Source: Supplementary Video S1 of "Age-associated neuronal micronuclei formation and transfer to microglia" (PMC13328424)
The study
The authors examine the nuclear envelope of cortical neurons in aged mice, ask whether micronuclei (small bodies separate from the main nucleus) occur there, and study their relation to microglia, using fixed tissue, electron microscopy, live imaging and RNA sequencing.

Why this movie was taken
To watch neuronal nuclei in the living brain rather than in fixed sections. It is two-photon imaging through a cranial window over the cerebral cortex of an 18-month-old NexCre: LSL-Sun1-GFP mouse. Sun1-GFP (white, single channel) labels the nuclear envelope of excitatory neurons; microglia and DNA have no marker of their own. According to the methods, z-stacks (50 µm total, 1 µm steps) were taken every 1 min and shown as average-intensity projections. Single panel, 61 frames; no clock or scale bar visible in the frames supplied. Whether this file shows the whole projected depth is not stated.

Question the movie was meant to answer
How do the shape and surroundings of neuronal nuclear envelopes behave over time in the living aged cortex, and do any small labelled bodies change?

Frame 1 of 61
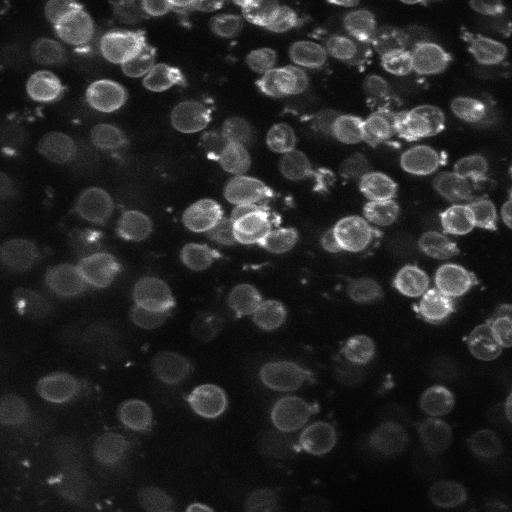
Excitatory neurons of an 18-month-old cortex show their nuclear envelopes here through Sun1-GFP. Sun1 spans the inner nuclear membrane, touches the lamina inside, and binds nesprins across the perinuclear space, coupling the nucleus to the cytoskeleton. These neurons no longer divide, so their envelopes must be maintained for a lifetime, and any micronucleus would be unlikely to come from a recent faulty mitosis; budding from the main nucleus is one alternative. Microglia and other glia share this tissue but are unlabelled, so they could be inferred only indirectly. The recording asks whether envelopes and small labelled bodies change shape, move or disappear over about an hour.

At the start, most nuclei are smooth, closed ovals with a continuous Sun1 rim, so their envelopes look largely intact. Some have bright internal lines or patches, perhaps envelope folds, although nuclei stacked in depth also overlap in projection. Many neurons carry bright granules clustered at one nuclear pole, frequently on the same side in neighbouring cells, and other granules lie apart from any visible nucleus. These could be micronuclei, Sun1-GFP in ER or lysosomes, or autofluorescent lipofuscin, which gathers beside the nucleus in aged neurons. Without a DNA marker, this frame cannot separate them, nor show whether any is moving.

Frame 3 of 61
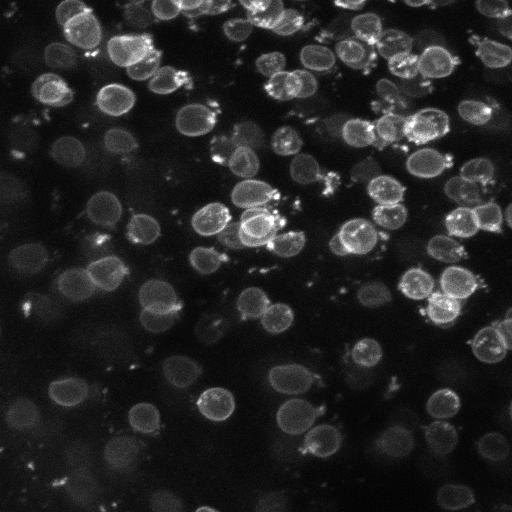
The neurons largely hold their nuclear shape over these two frame intervals (about two minutes): the same closed Sun1-GFP ovals persist, with no rupture or budding visible. Their positions shift together, so the cortex is moving against the imaging volume rather than neurons migrating. Lateral shifts are unequal, and overlapping outlines appear where one nucleus stood out before, so the sampled depth probably changed too; small offsets between granules and nuclei are therefore not evidence of transport.

Most polar granule clusters stay beside the same nuclei, as expected for material held in perinuclear cytoplasm, though this fits lysosomes or lipofuscin as well as micronuclei. One large nucleus now shows a short, sharp internal line where its signal was broader. An envelope invagination seen at a new depth is likelier than a fold formed within two minutes. Some granules that looked isolated at the start may likewise belong to neurons whose nuclei lie outside the sampled depth.

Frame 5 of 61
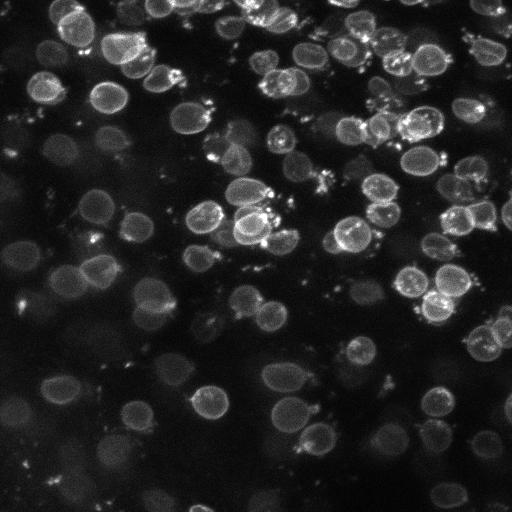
The neurons again keep their nuclear envelopes closed and their shapes steady, with no budding, rupture or fusion visible. The envelopes blurred briefly and then regained sharp rims as the tissue moved, while several overlaps and internal patterns changed, as expected from brain motion and a shifting sampled depth.

The large nucleus with the short internal line still carries it, including through the blur. That persistence favours a stable envelope fold over a transient wrinkle. If it is a true invagination, it would bring nuclear membrane, and perhaps ER calcium stores, closer to interior chromatin, but a projection cannot exclude a groove on the surface.

The granule pair at one oval nucleus's pole and the looser cluster nearby also keep their arrangement. Motile neuronal lysosomes typically travel micrometres within seconds to minutes, so these bodies are probably tethered or crowded in perinuclear cytoplasm. Lipofuscin-laden lysosomes fit, but so would stationary micronuclei.

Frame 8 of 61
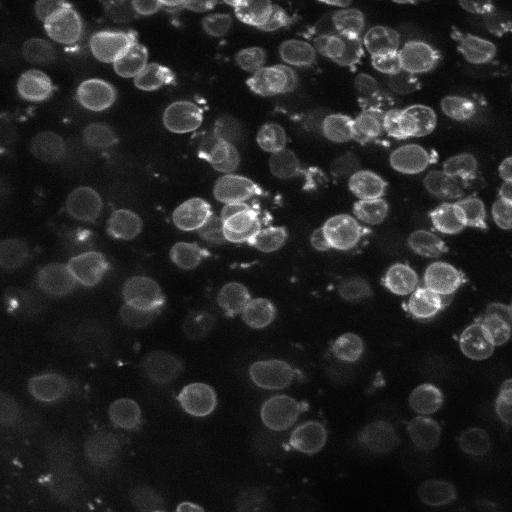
The neurons still keep their Sun1-GFP envelopes closed over these three frame intervals (about three minutes). What changes is which nuclei overlap: beside the large, strongly labelled nucleus, part of what looked like internal structure now shows as the outline of a second, overlapping nucleus. A faint rim also emerges behind a tight group of three. Neither is division or budding, because the tissue shifted as a whole and nuclei at different depths shifted by different amounts, probably through brain motion during the stack. Some patterns earlier listed as possible folds are therefore neighbouring nuclei seen through one another.

The short internal line in the other large nucleus remains recognisable, though more broken into spots, so a stable fold is still plausible. The granule pair stays at its oval nucleus's pole, and the looser cluster still abuts a dim nucleus, probably its own cell body. Granules and nuclei thus move as one unit, favouring retention in perinuclear cytoplasm without identifying the granules.

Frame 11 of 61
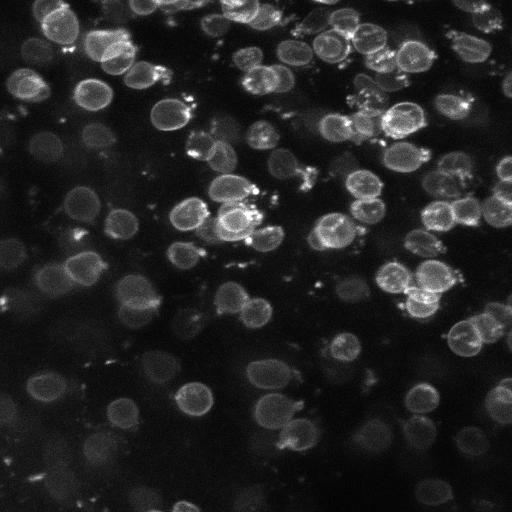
The neurons still show no rupture, budding or fusion of their Sun1-GFP envelopes; what changes is the alignment of nuclei at different depths. In the crowded group, two strongly labelled nuclei that stood partly side by side now lie almost concentric, as if one enclosed the other, and the dim nucleus behind the large one is more hidden. These overlaps closed, reopened and closed again within three minutes. Such reversibility fits brain motion, perhaps from breathing, pulse or slight movement of the animal, and argues against fusion or engulfment.

The granules follow the same pattern: the pair at the oval nucleus's pole moved away slightly and then returned, while the looser cluster spread and became compact again beside its dim nucleus. No directed transport or loss is evident. Some isolated granules are now drawn into streaks, so motion during the stack can stretch small bodies; I would therefore treat the earlier short internal lines as weaker evidence for stable envelope folds.

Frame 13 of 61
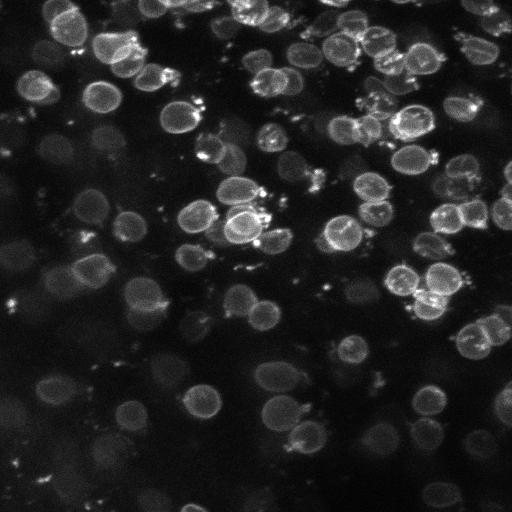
The neurons keep their envelopes closed and their nuclear shapes stable through another episode of brain movement. For one frame, the large, strongly labelled nucleus split into two overlapping outlines and granules were drawn out sideways; a minute later, the outlines realigned and the granules were compact again. Real nuclear division or deformation would be unlikely to reverse so exactly, so these were shifts between neurons at different depths.

The short internal line in the other large nucleus survived this episode and is now crisp within a sharp rim. It runs obliquely, whereas the motion streaks ran sideways, so my last note discounted it too strongly: it is probably a lasting envelope fold, although a surface groove or an overlying structure remains possible.

The granule clusters at the oval nucleus's pole and beside the dim nucleus returned with their neighbours, with no clear loss or transport. Their continued retention still does not distinguish micronuclei from lysosomes or lipofuscin.

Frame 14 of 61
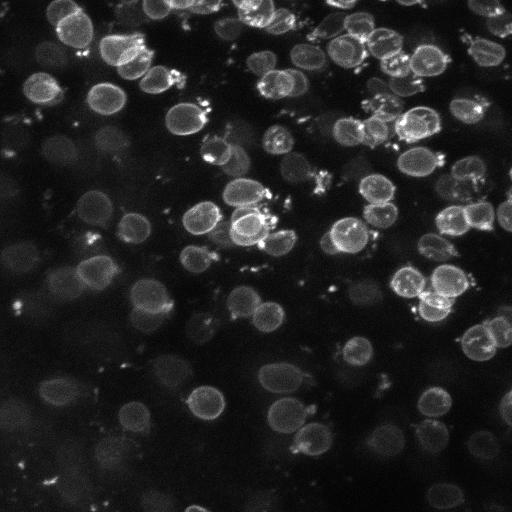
The neurons keep their envelopes closed over this minute, with no budding or rupture. The tissue moved sideways again, and several brightly labelled nuclei shifted farther than the dim ones. As a result, the dim nucleus behind the large one is more exposed and the nearly concentric pair is less centred. Brain motion during the stack explains this better than neurons moving past one another.

The internal line in the large nucleus stays in the same part of the envelope but now reads as short, beaded segments. The position supports a lasting fold or groove, but its fine shape probably depends on how motion samples it, so remodelling cannot be claimed. In the strongly labelled nucleus, a smaller rounded outline and a separate irregular line are now clearer; the outline is probably an overlapping nucleus, while the line could be a fold.

The granule pair remains at its oval nucleus's pole, and the looser cluster stays beside its dim nucleus, so neither shows directed transport or loss.

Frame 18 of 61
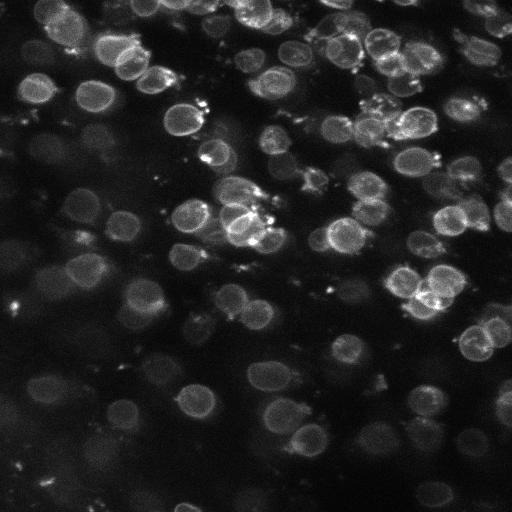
The neurons keep their closed envelopes and granule caps for three minutes, then the tissue lurches in the last minute. Overlaps change in opposite ways at once: the almost concentric pair in the crowded group separates into crossing outlines, while a side-by-side pair elsewhere becomes nearly concentric. Neighbouring nuclei and granules also shift unequally, and some rims blur. Brain motion, with a probable change in sampled depth, explains this better than fusion, fission or migration.

The internal spots and short line in the large nucleus with the dim partner behind it vary at first, then are largely lost as its interior blurs. One such frame cannot show that a fold smoothed out; a fold should return with focus.

The looser cluster now resolves into granules around a small, faintly labelled body. It may have its own shrunken or out-of-plane cell body, so my assignment to the dim neighbouring nucleus is less secure. The granules at the oval nucleus's pole smear but stay with it.

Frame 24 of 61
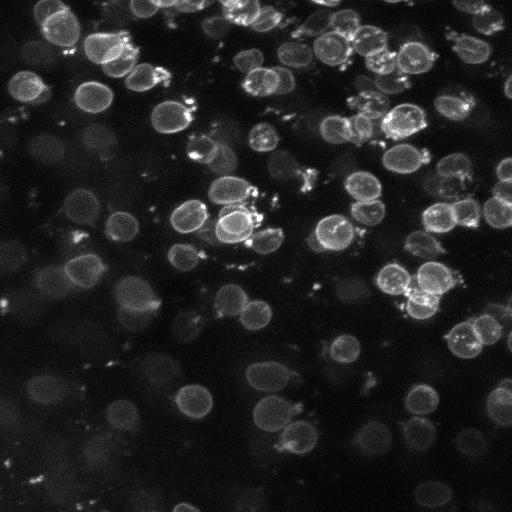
The neurons come through the lurch with closed envelopes: within a minute the rims sharpen, the pair in the crowded group is nearly concentric again, and the other overlapping pair opens back to side by side. After another brief blur the tissue is steady for two minutes, then slides sideways as a whole in the last minute without losing focus. This reversal confirms displacement between depths, not fusion or fission.

The large nucleus with the dim partner regains its internal spots and short line in the same region, loses them in the second blur, then regains them. That recurrence supports a lasting envelope fold or groove, though an overlying structure is still possible.

The looser cluster is compact again, and the faint body among its granules has largely disappeared. Because that body shows best in blurred frames, it is probably a structure at another depth, so a shrunken cell body is now less likely. Polar granules remain with their nuclei; a few now seem to trace small loops, which could be membrane-bound micronuclei or merely clustered lysosomes or lipofuscin.

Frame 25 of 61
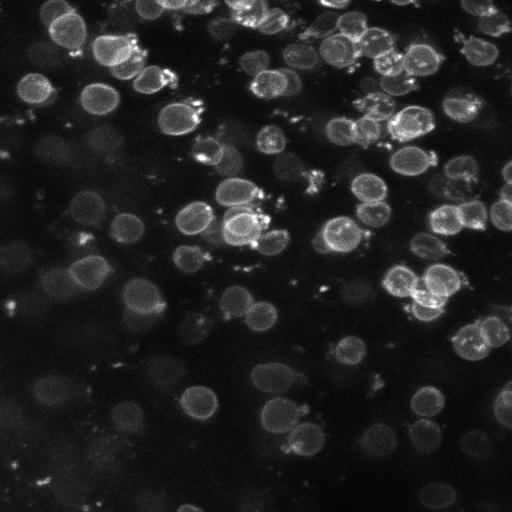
The neurons keep their envelopes closed over this minute, with no budding, rupture or fusion, as the tissue slides sideways, back over most of the distance it moved a minute earlier. Depth alignment accounts for the main changes: one granule-capped nucleus seems crossed by a new arc, but this is probably its own rim against a dim nucleus behind it, not a fresh invagination.

The large nucleus with the dim partner gives a more useful clue. Its internal line turns into an irregular curve and a spot, which move the same way as the surrounding rim but lag it slightly, by about one twentieth of the nuclear width. A feature at exactly the depth of the rim should keep pace with it. So small a lag fits a fold or groove on the upper or lower nuclear surface; an overlying structure is also possible, while a deep invagination at mid-nucleus fits less well.

The granules at the oval nucleus's pole stay attached but merge into a column, so their small loops are not yet reliable evidence for micronuclei.

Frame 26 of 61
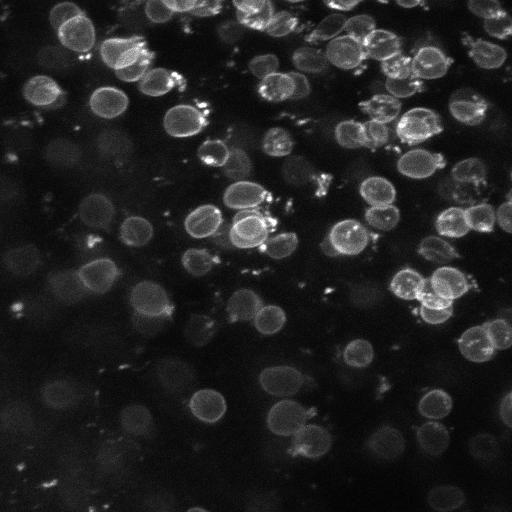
The neurons keep their envelopes closed as the tissue shifts again, this time with sharper focus. Thin continuous rims return and several granule caps that had smeared resolve into separate bodies beside the same nuclei. That argues against granules fusing and splitting within minutes; brain motion had merely blurred them together, and their identity is still open.

In the large nucleus with the dim partner, the internal line and spot make up their small lag and return to nearly the same place within the rim. A lag that reverses is best explained by motion during the stack displacing slightly different depths, so a stable fold or surface groove belonging to this envelope fits better than an unrelated overlying structure.

A smaller oval neuron in the crowded group now shows a clearer oblique line along its nucleus, possibly another lengthwise fold. Another small nucleus regains a crisp, dark-centred rim but keeps its bright patch on one side, which could be locally dense envelope or overlapping granules. Neither feature need have formed during this minute.

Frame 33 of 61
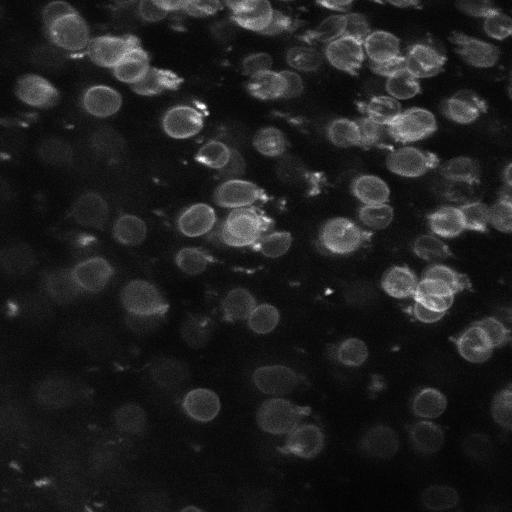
The neurons keep their envelopes closed for these seven minutes. Apart from a brief softening two minutes in, the tissue stays fairly steady until it slides sideways over the last two minutes and many rims blur. In the last minute the capped oval nucleus and the small nucleus with the bright patch slide about twice as far as several dim nuclei, yet over both minutes all of them move by a similar amount, about one seventh of a nuclear diameter. Each depth is sampled at a different moment, so this separates depths and does not show a granule or neuron moving on its own. The whole field also dims by about a tenth, nuclei and tissue background alike, so this is not loss of envelope from particular neurons.

The large nucleus with the dim partner loses its internal line in the soft frame, regains it in the same region, and keeps a smeared streak through the slide. This again favours a lasting fold or surface groove. By contrast, a small nucleus nearby shows an internal spot that fades and returns, then reads as a short sideways line, so motion can imitate a fold.

The granule caps blur but stay with their nuclei, and the loose cluster remains compact. Nothing shows clear budding, transport or clearance, and granule identity is unresolved.

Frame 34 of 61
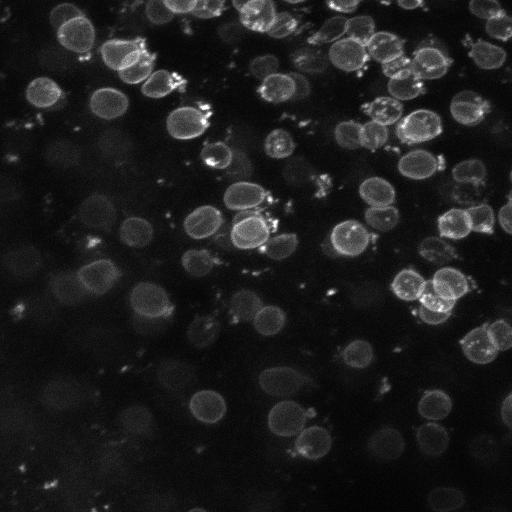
The neurons come out of the lurch with closed envelopes: rims sharpen everywhere within the minute, and the nearly concentric pair in the crowded group slides into a partial overlap, again a matter of depth alignment rather than fusion or fission.

Internal features now separate better. In the small nucleus near the large one with the dim partner, the sideways line contracts to a round spot, confirming that motion had drawn it out. The large nucleus regains its separate spots and short streak in the same region, and the smaller oval neuron in the crowded group again shows its oblique lengthwise line. Such recurrence favours lasting envelope folds or surface grooves.

The bright patch of the small dark-centred nucleus now lies just inside its rim, having seemed to jut outside it. It could be locally dense envelope or granules above or below the nucleus; this one shift does not show entry. Polar caps resolve into discrete bodies beside the same nuclei, without clear transport or loss.

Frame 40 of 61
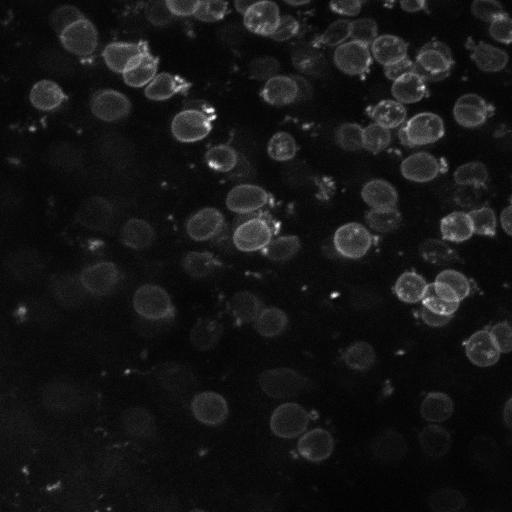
The neurons keep closed envelopes through two more brain shifts, two and six minutes into this interval, while the whole field dims steadily and loses more than a quarter of its signal. Bright nuclei, dim nuclei, granules and tissue background fade together. The first shift blurs several dim nuclei, which sharpen within a minute but do not regain brightness. Fading this general points to weaker illumination or light collection, perhaps with some bleaching, and not to envelope breakdown or to particular neurons leaving the sampled depth. By the end, a faint outline has emerged behind the capped oval nucleus in spite of the dimming, probably a neighbouring nucleus coming into depth and not a bud.

The large nucleus with the dim partner loses its internal spots at the first shift while its rim stays visible, then regains them. Since they depend on depth, a groove or local fold near one surface fits better than an invagination running through the nucleus. A line across another capped nucleus is faint but still there, inside a rounder second outline, so it is probably an overlapping rim.

The small dark-centred nucleus's bright patch has alternated between jutting outside the rim and lying along it, which argues against granule entry or exit. The caps and loose cluster persist, without clear transport or clearance.

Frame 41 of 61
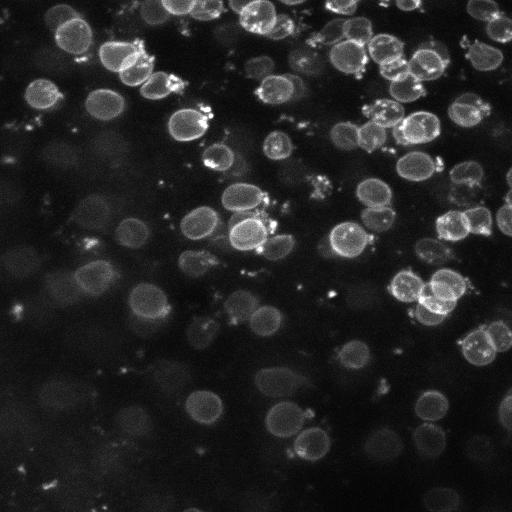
The neurons come out of the second brain shift with closed envelopes, and the whole field brightens about 1.7-fold within this one minute, back to roughly its starting level. Bright rims, dim nuclei, granules and the faint tissue background all rise together while shapes and overlaps hardly change. New Sun1-GFP could not accumulate this fast, and a change of depth would brighten some nuclei and dim others. Restored illumination or light collection, such as a gain change or fresh immersion fluid, is therefore likelier, and the preceding dimming was mostly of the same kind; bleaching or envelope breakdown would not have reversed. The outline behind the capped oval nucleus fades again, supporting a neighbour at another depth, not a bud.

In the large nucleus with the dim partner, a round spot and a short irregular streak remain in the same region, again favouring a persistent local fold or surface groove. The line across the other capped nucleus is plain again and still looks most like an overlapping rim.

One spotted nucleus with a polar cap now shows a closed rim around coarse bright bodies that resemble those in its cap. At the start only its scattered granules stood out, and the rim has cleared gradually since, as expected if its depth drifted into view. Granules without a visible nucleus can thus belong to an intact neuron, and some apparent internal features are probably perinuclear granules above or below the nucleus. Caps and the loose cluster persist, without clear transport or clearance.

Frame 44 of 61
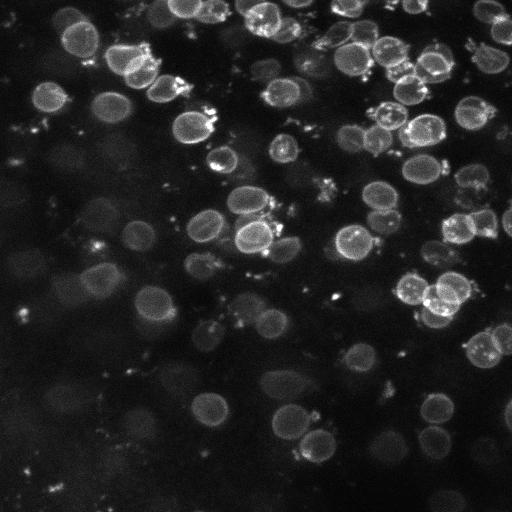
The neurons keep their envelopes closed and their polar caps in place for these three minutes, with no budding, rupture or fusion visible. The tissue drifts gradually sideways, and rims and granules soften one minute in, then stay sharp for the last two. In that softer frame, two granules beside a small pair of nuclei join into a streak before separating again, so motion joined them and no real contact or fusion need have occurred.

The spotted nucleus with the polar cap regains much the same pattern of coarse bodies after the softening, and these travel with its rim. They therefore seem held close to this nucleus, but granules pressed against it, envelope folds and inward protrusions would all behave this way.

The large nucleus with the dim partner loses contrast in its internal features, then recovers a short line and spots in the same region, again favouring a lasting fold or groove. The loose cluster also persists, so no clearance is evident.

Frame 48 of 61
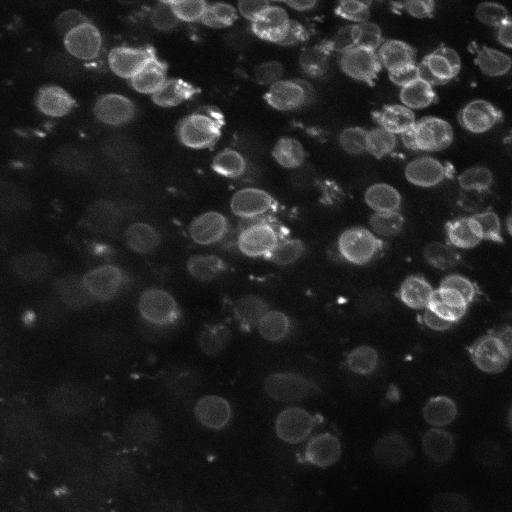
The neurons keep their envelopes closed over these four minutes: rims and internal features are crisp for the first two, then another brain shift softens many nuclei and changes their overlaps in the last two. In the tight group of three, overlapping nuclei slide further across one another, while some nuclei elsewhere barely change. Displacement between sampled depths again explains this better than fusion or swelling.

In the large nucleus with the dim partner, the oblique streak and spots are sharpest just before the shift, then only blurred spots remain in the same region. The round spot in the small nucleus beside it persists throughout, so it is probably a stable local fold or a granule against the envelope. A small nucleus standing alone loses its looped interior pattern to blur, too recently to call remodelling.

The loose cluster narrows and then spreads during the shift without leaving its place. Polar caps smear but stay with their nuclei, so there is still no clear transport, budding or clearance.

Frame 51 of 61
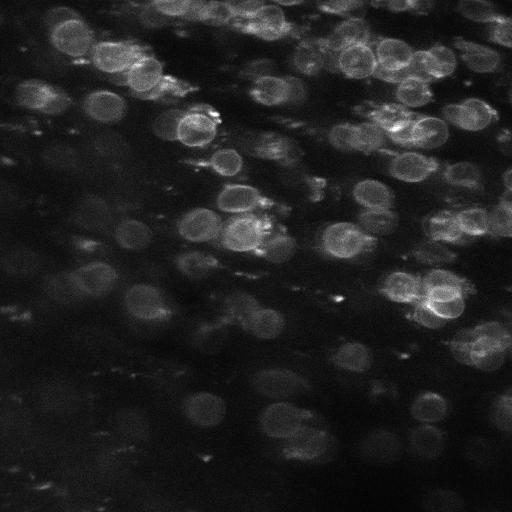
The neurons first recover from the previous shift, with rims crisp two minutes into the interval, and then are caught in one of the strongest lurches so far. The small nucleus standing alone regains its looped interior pattern before smearing again, so its earlier loss was blur and not remodelling of the envelope.

In the final minute several well-separated neurons gain a second outline at once, including nuclei that stood single a minute earlier. Simultaneous fission in non-dividing neurons is implausible; the brain probably jumped during the stack, so one nucleus was recorded at two positions. Some overlaps I earlier assigned to neighbours may therefore be such doubles.

The bright patch of the small dark-centred nucleus becomes a sideways streak beyond its rim. This suggests that it lies at a different depth from much of that rim, but does not show expulsion. The spotted nucleus had regained its coarse bodies, and the polar caps and loose cluster remain in place, without clear transport or clearance.

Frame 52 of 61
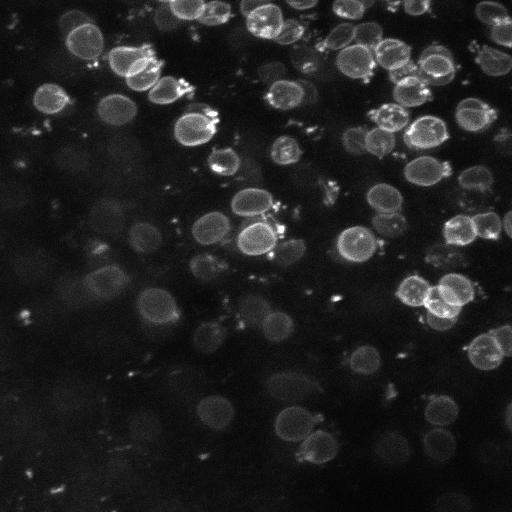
The neurons emerge from the strong lurch with closed, smooth envelopes. Some second outlines vanish within the minute: a nucleus that looked double near the edge of the group is single again, so it had been recorded at two positions. Elsewhere, faint second outlines remain beside brighter rims, so those are real neighbours at other depths.

The small nucleus standing alone regains its looped interior, the spotted capped nucleus its coarse bodies, and the large nucleus with the dim partner its spot and short streak. Recovery of the same patterns after such severe blur strengthens the case for lasting envelope folds or closely held granules. That nucleus standing alone and another dim one also show a small pointed tip, perhaps envelope pulled locally through its nesprin links or a granule pressed against it; it need not be new.

The small dark-centred nucleus's bright patch again lies along its rim, so it was not expelled. Polar caps resolve into discrete bodies, and the loose cluster persists, without clear budding or clearance.

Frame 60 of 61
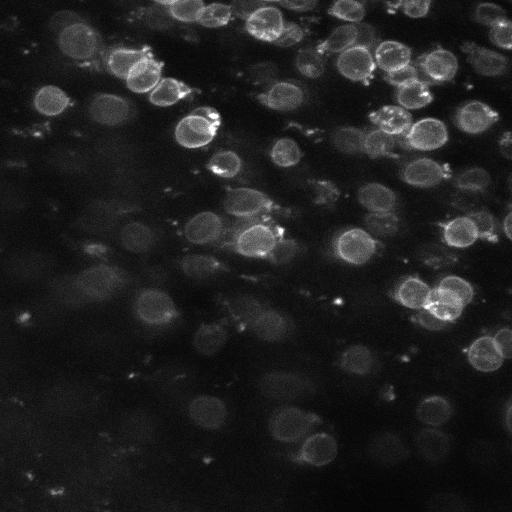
The neurons still keep closed Sun1-GFP envelopes over these eight minutes, but the last two are disturbed differently at different depths. First the strongly labelled capped nuclei, the spotted nucleus with its neighbours and part of the tight group of three smear sideways, while the oval nucleus and the crowded group stay sharper. A minute later the first set recovers, and the oval nucleus, the crowded group and several dim nuclei blur. The oval nucleus's tapered shape now is therefore probably motion, not envelope deformation.

The small nucleus standing alone keeps its looped interior through milder shifts, then looks smoother after the lurch; a single such frame cannot show that folds were lost. The small dark-centred nucleus's bright patch stretches and becomes compact again. One bright cap lies across a second overlapping outline, so its granules could belong to either neuron.

The loose cluster spreads but persists. Nearly an hour thus shows no clear budding, transport or clearance; with DNA and microglia unlabelled, granule identity and any microglial contact stay open.

